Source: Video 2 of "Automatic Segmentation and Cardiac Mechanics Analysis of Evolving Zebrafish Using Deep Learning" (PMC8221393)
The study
The authors film beating hearts of living, anaesthetised zebrafish embryos, 2 to 5 days postfertilization, by light-sheet microscopy. They train a U-net on hand-drawn masks to outline the space inside the heart and use the volumes to study heart mechanics.

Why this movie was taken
Videos 1 and 2 are cited together where segmentations are reconstructed in 3D and automatic and manual masks are compared. The fish are tg(cmlc2:gfp), with fluorescent heart muscle, but the muscle signal is not shown. The red object is a computer-rendered surface, taken to be the segmented inner space (atrium plus ventricle, not labelled separately). The file has no real caption; whether this is the manual or automatic version is unsure, and the age is probably 4 days. Single panel, 100 frames. Scale bar 30 µm. The clock runs 0 to 99 s, 1 s per frame, probably a frame counter rather than true time.

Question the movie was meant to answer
How do the shape and size of the segmented inner space look through the heartbeat, and how smooth or rough is its surface?

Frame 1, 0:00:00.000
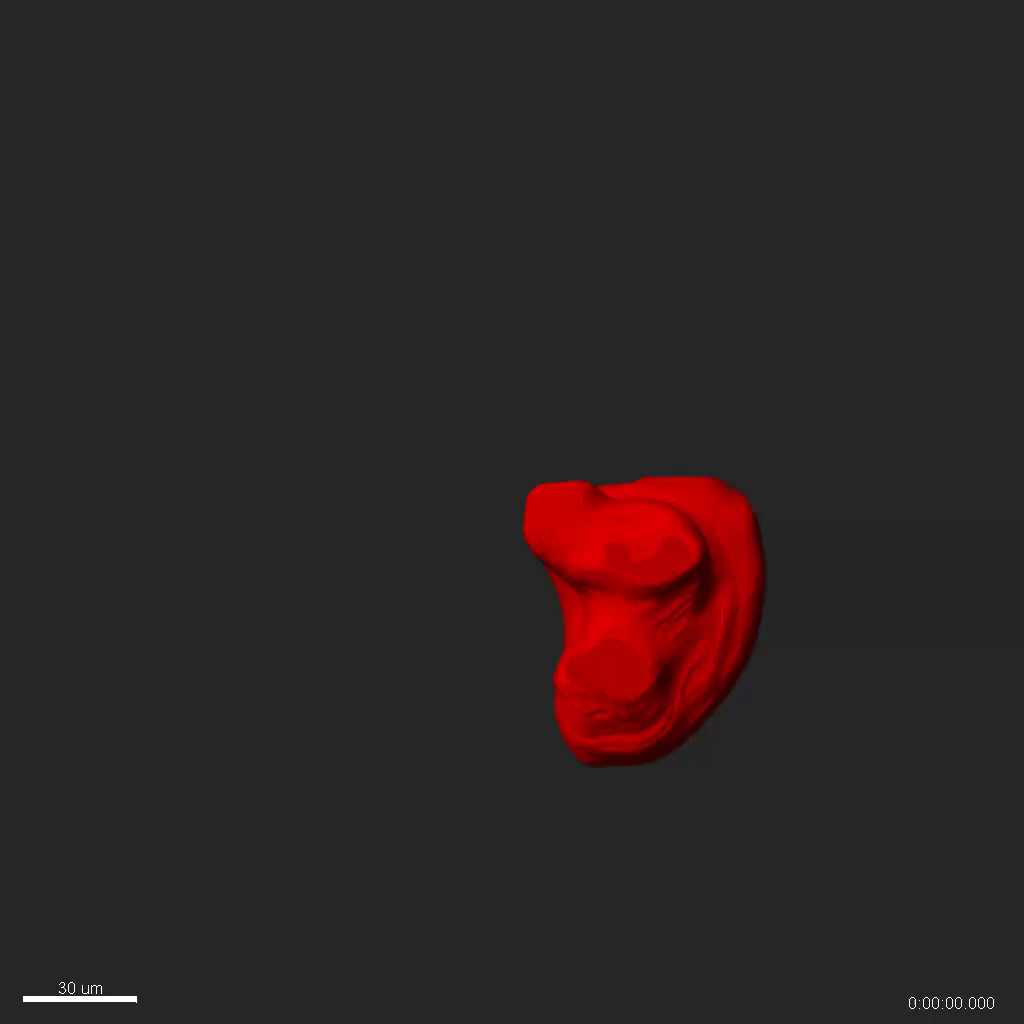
The heart of a zebrafish larva, probably about 4 days old, is a looped, two-chambered pump. Its thin myocardial wall, lined by endocardium, encloses the blood space that this rendered surface represents. Normally, pacemaker cells at the sinus venosus fire first and the atrium contracts, pushing blood through the atrioventricular (AV) canal. After a short conduction delay there, the ventricle contracts and ejects into the outflow tract. Calcium-triggered myocyte shortening empties each chamber, while relaxation and inflow refill it, so chamber volumes should mirror each other. The cmlc2-driven GFP marking heart muscle is not displayed.

The cavity shown is almost certainly the ventricle alone. The same paper's Video 1 shows what appears to be the same cavity, joined by a narrow neck to a larger atrium, and here that atrium is left out. The blunt projection sits where that neck begins, so it is the ventricular end of the AV canal, cut off, and not an outlet. The broad curved body and the rounded front lobes are one bent chamber. One frame cannot tell filling from emptying. The outer contour is smooth, while fine ridges line the recess between the lobes. These could be wall folds or early trabecular imprints, but slice-by-slice mask steps are as likely, and the flat faces probably mark where the segmentation was cut off.

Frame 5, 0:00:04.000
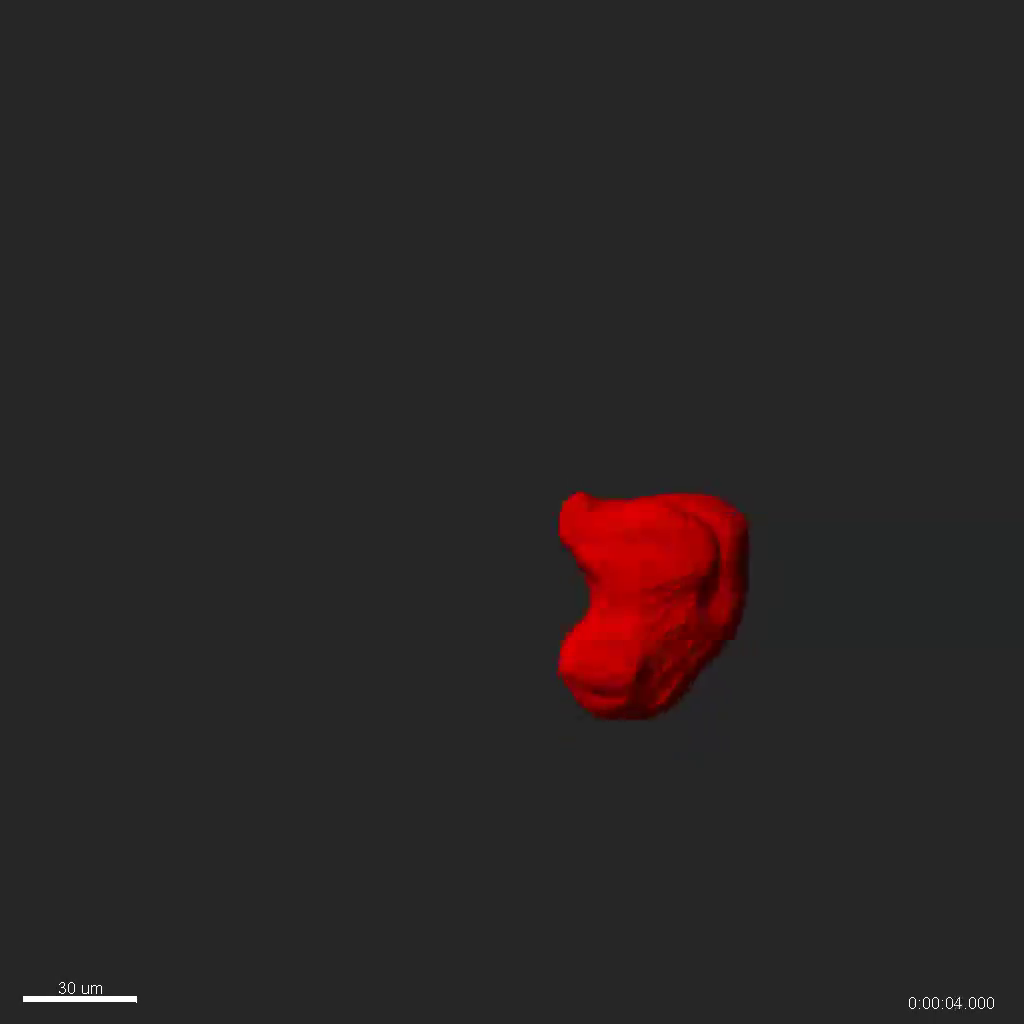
The ventricle is emptying the blood space that this surface represents, probably as shortening myocytes pull the wall inward during systole. The cavity's visible length falls steadily from about 77 to 60 µm and its width from about 64 to 50 µm. The outer curved body thins, the blunt projection narrows and the waist indents more deeply, so the cavity is changing shape as well as size. Narrowing of the projection fits an AV inlet being squeezed shut as the ventricle contracts, although the valve itself is not shown.

No lobe expands in exchange because the atrium is not part of this surface. In the paper's Video 3, which appears to show that atrium on the same clock, the atrial outline grows by about 6% over these steps, as expected if it refills while the ventricle ejects. Clock intervals cannot give a contraction speed.

The flat face on the lower lobe has become rounded, as expected if the shrinking cavity withdrew from a cut-off plane. The recess beside the outer body stays ridged and looks rougher. Wall folding during contraction could do this, but mask errors in a narrowing gap and video compression could too.

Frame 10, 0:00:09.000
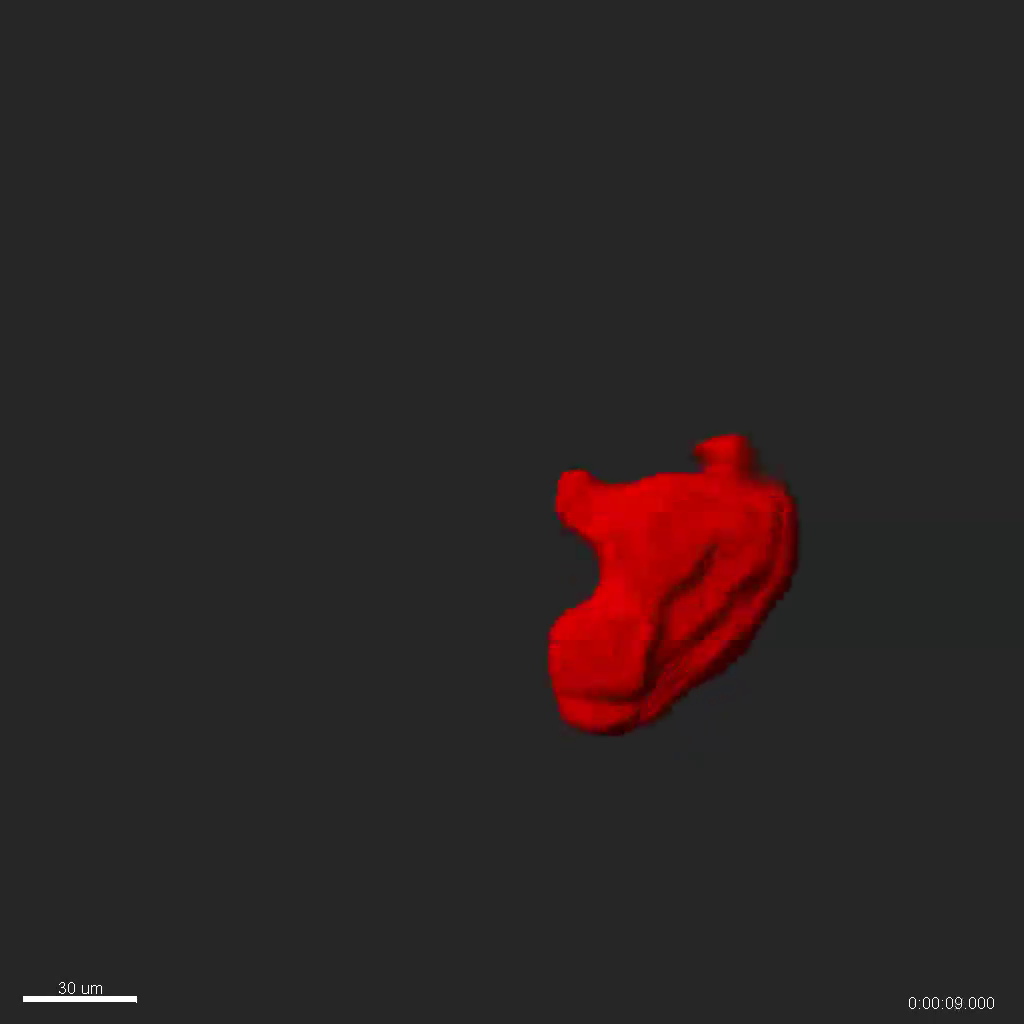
The ventricle has passed from emptying to refilling: relaxing myocytes probably let the wall yield to incoming blood, the start of diastole. It is most compact around clock 5 to 6, then spreads quickly from clock 7, first at its outer shoulder and then in the lower lobe. Width recovers to about 66 µm and the outlined area grows by about half. In younger zebrafish embryos an early filling wave, driven by ventricular suction, precedes the atrial one (PMC2773122). That could apply here, as the atrial outline in Video 3 hardly shrinks yet, but the atrium is cut open there, so this is weak evidence.

A narrow-necked knob grows from the outer shoulder by clock 8 to 9. It lies across the chamber's base from the AV projection, so it is probably at the outflow end, or is blood space the mask only now includes. The AV projection stays slim although blood must be entering, so its outline does not track flow simply.

The rough recess resolves into long oblique grooves that persist as the cavity expands, so they are less likely to be random mask noise. In other zebrafish ventricles, trabeculae begin to form around 3 days (PMC6463151), but wall folds or consistent mask errors remain possible.

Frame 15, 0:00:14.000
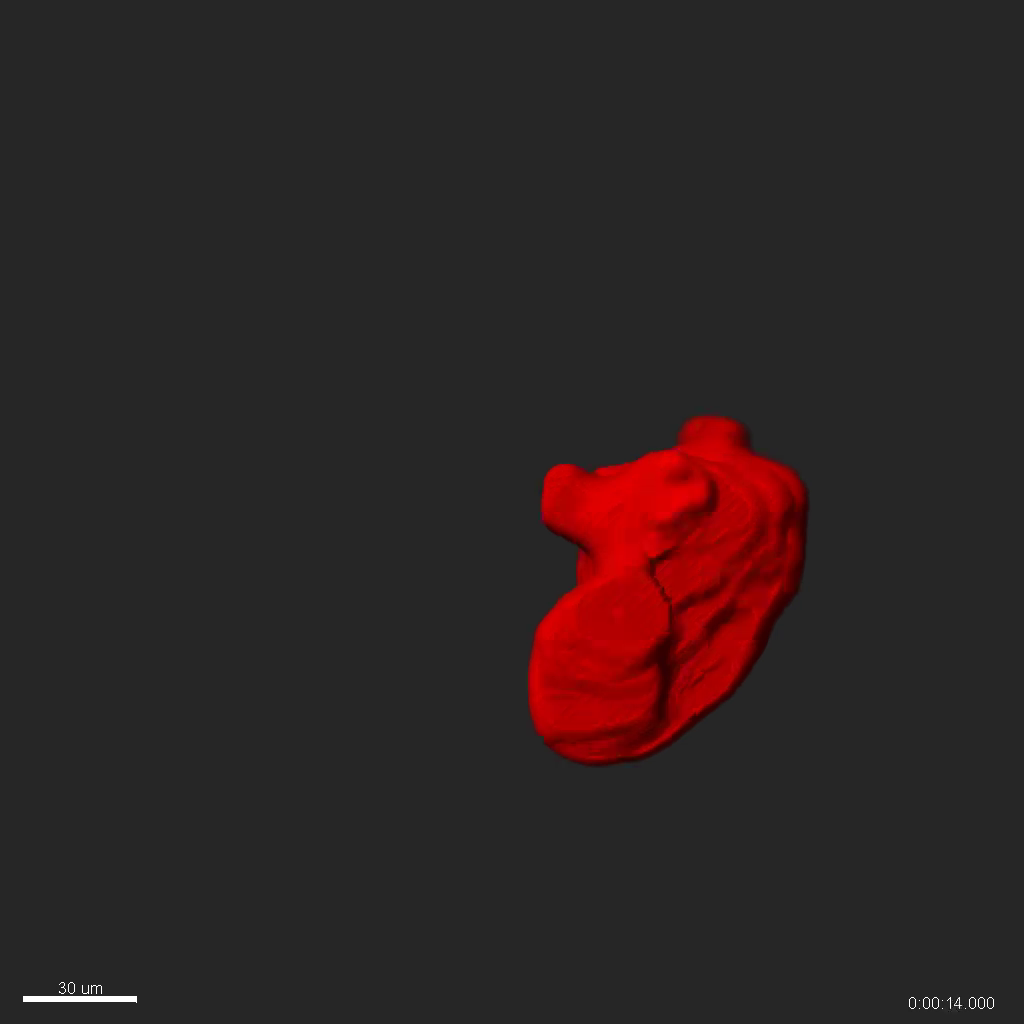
The ventricle keeps filling quickly, probably because relaxed myocytes let the wall stretch under incoming blood. Width rises from about 66 to 75 µm, and length without the knob from about 70 to 84 µm. The lower lobe swells most and the outer body also broadens. The gain per step is shrinking by clock 14, which marks the end of rapid early filling rather than necessarily the end of diastole. The atrial outline in Video 3 falls by about 12% over the same steps, consistent with blood passing from atrium to ventricle. The cavity now exceeds its size at clock 0, so the movie began partway through ejection.

The shoulder knob does not simply keep growing: it shrinks almost to nothing by clock 11, then returns broader at clock 12. Blood space at the outflow end could narrow and reopen, but intermittent inclusion by the mask fits equally well.

The oblique grooves persist in the fuller cavity, which supports real wall relief such as trabeculae. The lower lobe's renewed flat face and jagged edge instead suggest that it has refilled to the segmentation's cut-off. A rounded bulge stands out beside the waist at clock 14; a single frame cannot separate local filling from a mask change.

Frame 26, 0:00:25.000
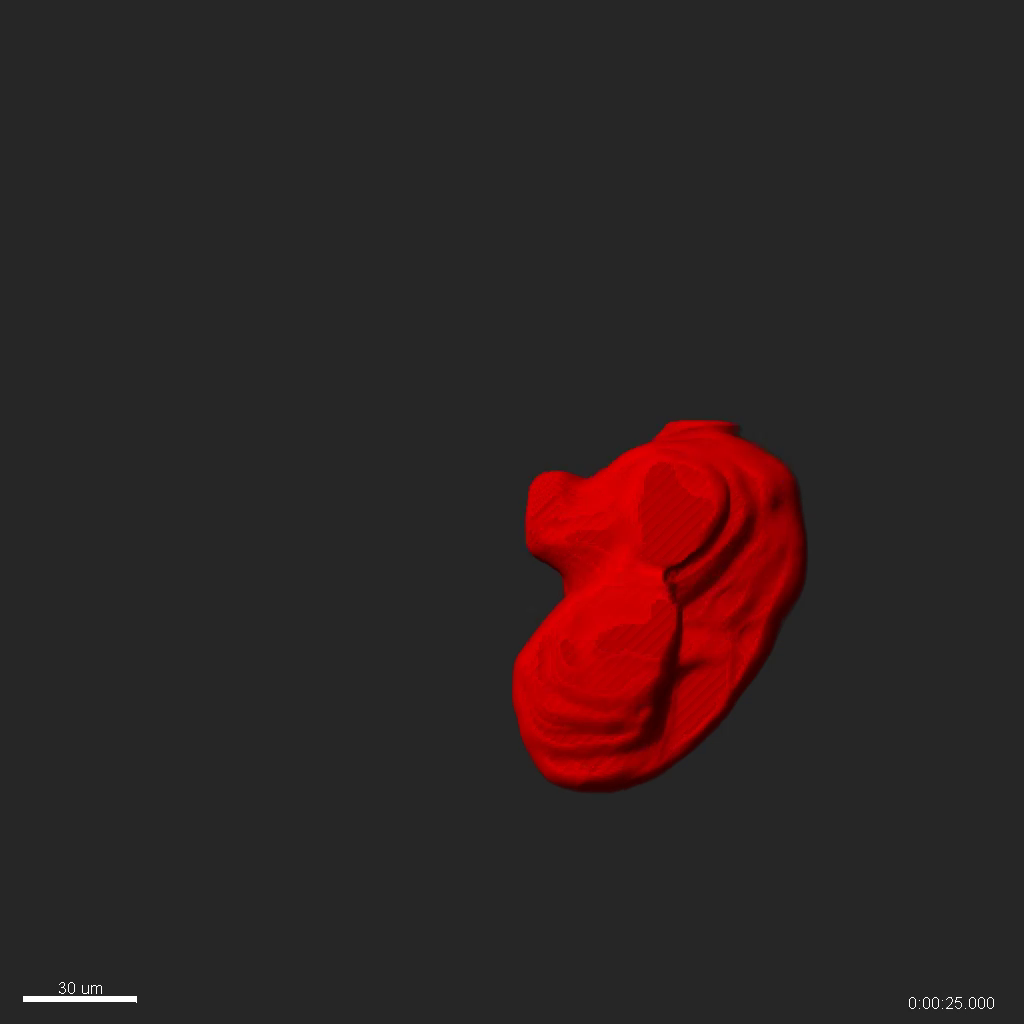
The ventricle is still filling, at first slowly, as expected once early relaxation has finished. Its outlined area grows only about 5% from clock 14 to 23, then another 9% in the last two steps, so filling is picking up again. Length without the knob rises from about 84 to 93 µm and width only from about 74 to 78 µm, mostly at the lower lobe's free end, while the outer shoulder hardly moves. The renewed gain is mainly in the upper body beside the AV projection. In Video 3 the atrial outline shrinks by about a fifth over this interval, so atrial emptying is the likely source of this blood, whether by contraction or passive drainage.

The bulge beside the waist persists and broadens into a rounded lobe by clock 16, so it is probably real filling rather than a one-frame mask change. The knob fades almost completely by clock 20, then returns as a low, flat-topped cap, more like blood space cut off by the mask than a moving valve.

The oblique grooves give way to curved terraces as the cavity fills. Wall folds being stretched out could do this, but the stepped contours and flat, hatched patches at clock 24 to 25, when the picture abruptly sharpens, are probably slice steps in the segmentation.

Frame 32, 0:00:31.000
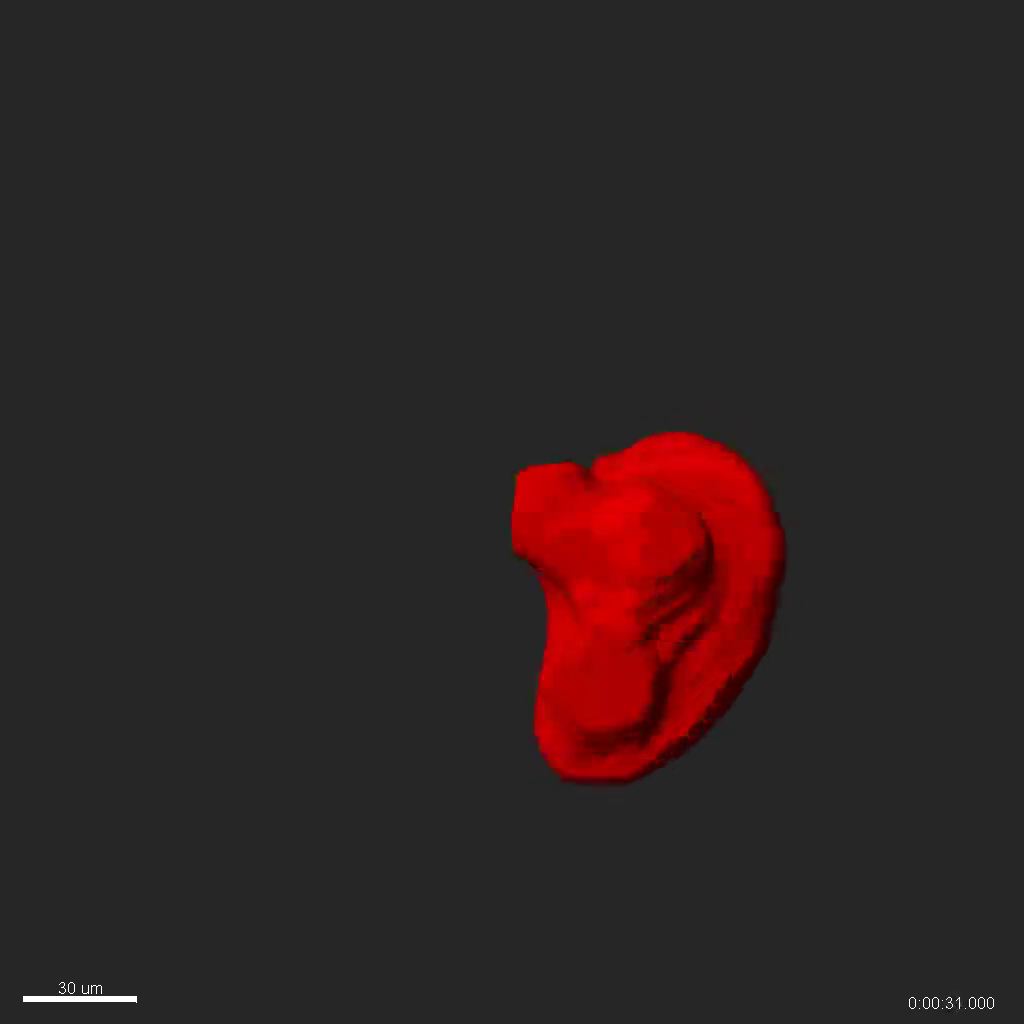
The ventricle receives a last surge of blood and then turns to systole. Its outlined area climbs about 9% further to a peak at clock 26 to 28, with the upper body and shoulder swelling around the AV projection. In Video 3 the atrial outline falls by about 18% between clock 25 and 27, so this is probably atrial contraction topping up the ventricle. From clock 29 ventricular myocytes are probably shortening: the main body narrows from about 78 to 66 µm while length ends near 93 µm, so early emptying is mainly circumferential. The lower lobe draws in most and the outer wall later. The atrial outline grows again as this starts, the expected hand-over between chambers.

The AV projection is broad through the surge, about 25 to 27 µm, as an open, blood-filled inlet would be. Its extra lengthening at clock 26 lasts one step and looks like a shift in where the mask divides the chambers. The shoulder cap merges into a dome and has gone by clock 31.

The oblique grooves in the recess look deeper as the cavity narrows, which suits wall folding, though compression exaggerates the roughness. The lobes' hatched flat faces soften, and the lower one shrinks, consistent with blood space withdrawing from a cut-off plane.

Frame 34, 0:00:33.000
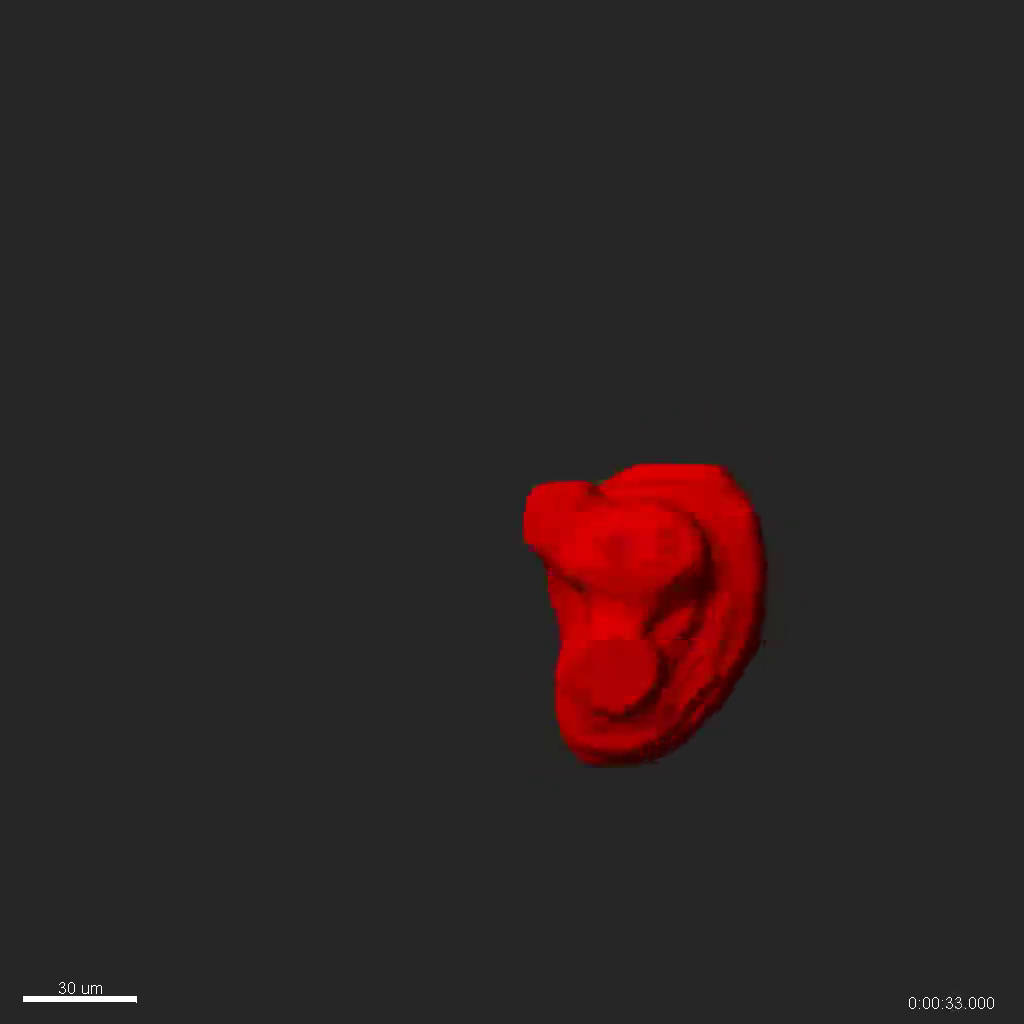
The ventricle is now well into systole: the shortening myocytes are probably emptying this cavity along its length as well as its girth. Length falls from about 93 to 86 and then 80 µm over two clock steps, while the main body narrows from about 66 to 56 µm. The outer shoulder descends almost twice as far as the lower lobe's free end rises, so the body shortens unevenly. Shortening after narrowing could reflect the order in which wall regions activate, but the missing myocardial signal leaves that a guess.

The blunt AV projection now narrows too, from about 24 to 17–19 µm, as expected if the contracting canal and its valve close the inlet against backflow, though neither is visible. The atrial outline in Video 3 expands by nearly a fifth over these steps, so the atrium is refilling while the ventricle ejects. The waist between the front lobes deepens, and the oblique grooves look fewer, as infolding or loss of picture detail could each produce.

The lower flat face persists as a smaller rounded disc, consistent with a narrowing lumen still crossing a cut-off plane. The shoulder's newly flat crest is probably a mask step.

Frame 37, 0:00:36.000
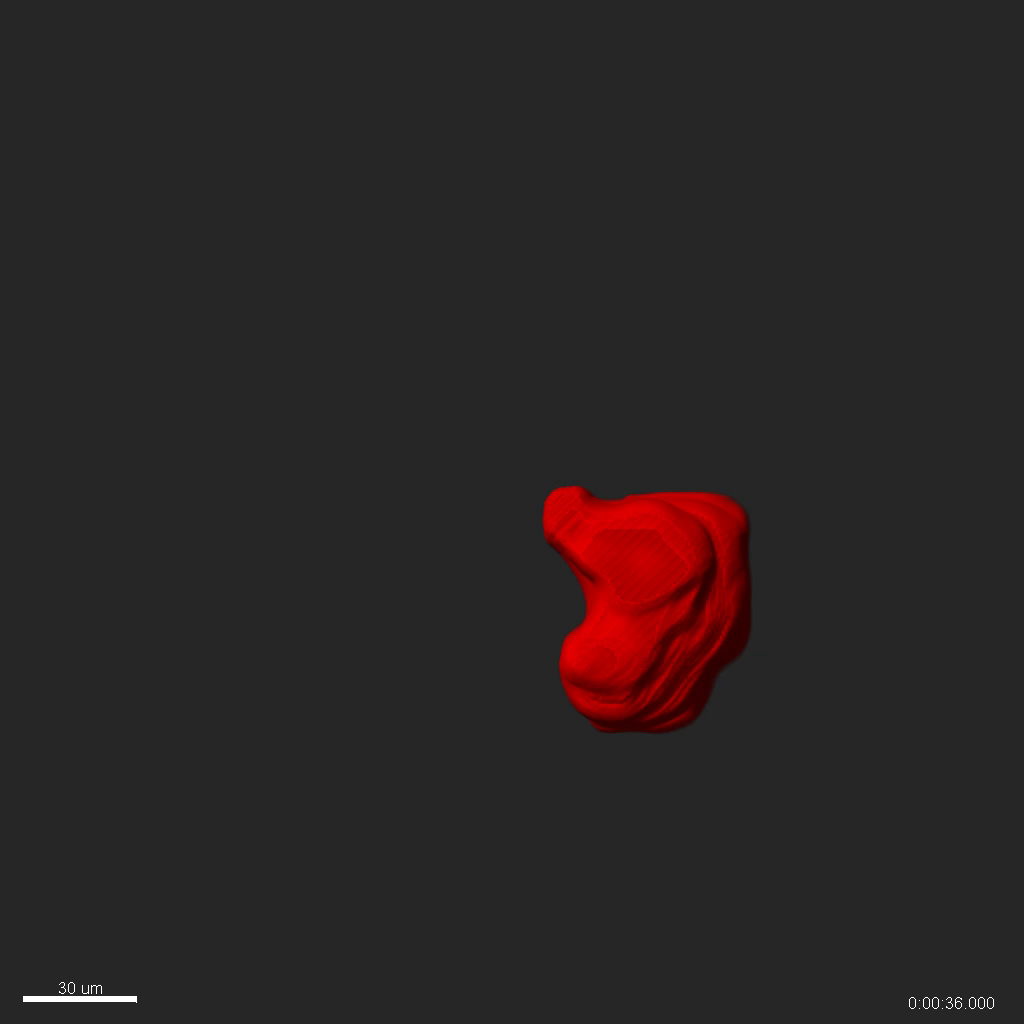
The ventricle is approaching the end of this second systole, with myocytes probably still shortening but squeezing out less with each step. Cavity length falls from about 80 to 73, 68 and finally 65 µm, so emptying slows as it nears the compact state of the first beat. Both ends now draw in by about 6 to 9 µm, unlike the earlier uneven shortening. The main body narrows from about 56 to 50 µm, and its concave side retreats farther than the outer wall, exposing a deep notch beside the waist and giving the cavity a bent shape. The AV projection thins from about 17 to 12 µm, as a closing inlet would, while the atrial outline in Video 3 is already close to its largest.

The picture is refreshed sharply at clock 36 and shows several parallel oblique grooves, so their apparent loss just before was probably compression blur. Wall folding fits, though slice steps could contribute. The lower disc shrinks to a faint patch as the lumen withdraws, while the upper lobe's hatched flat face is probably another mask step.

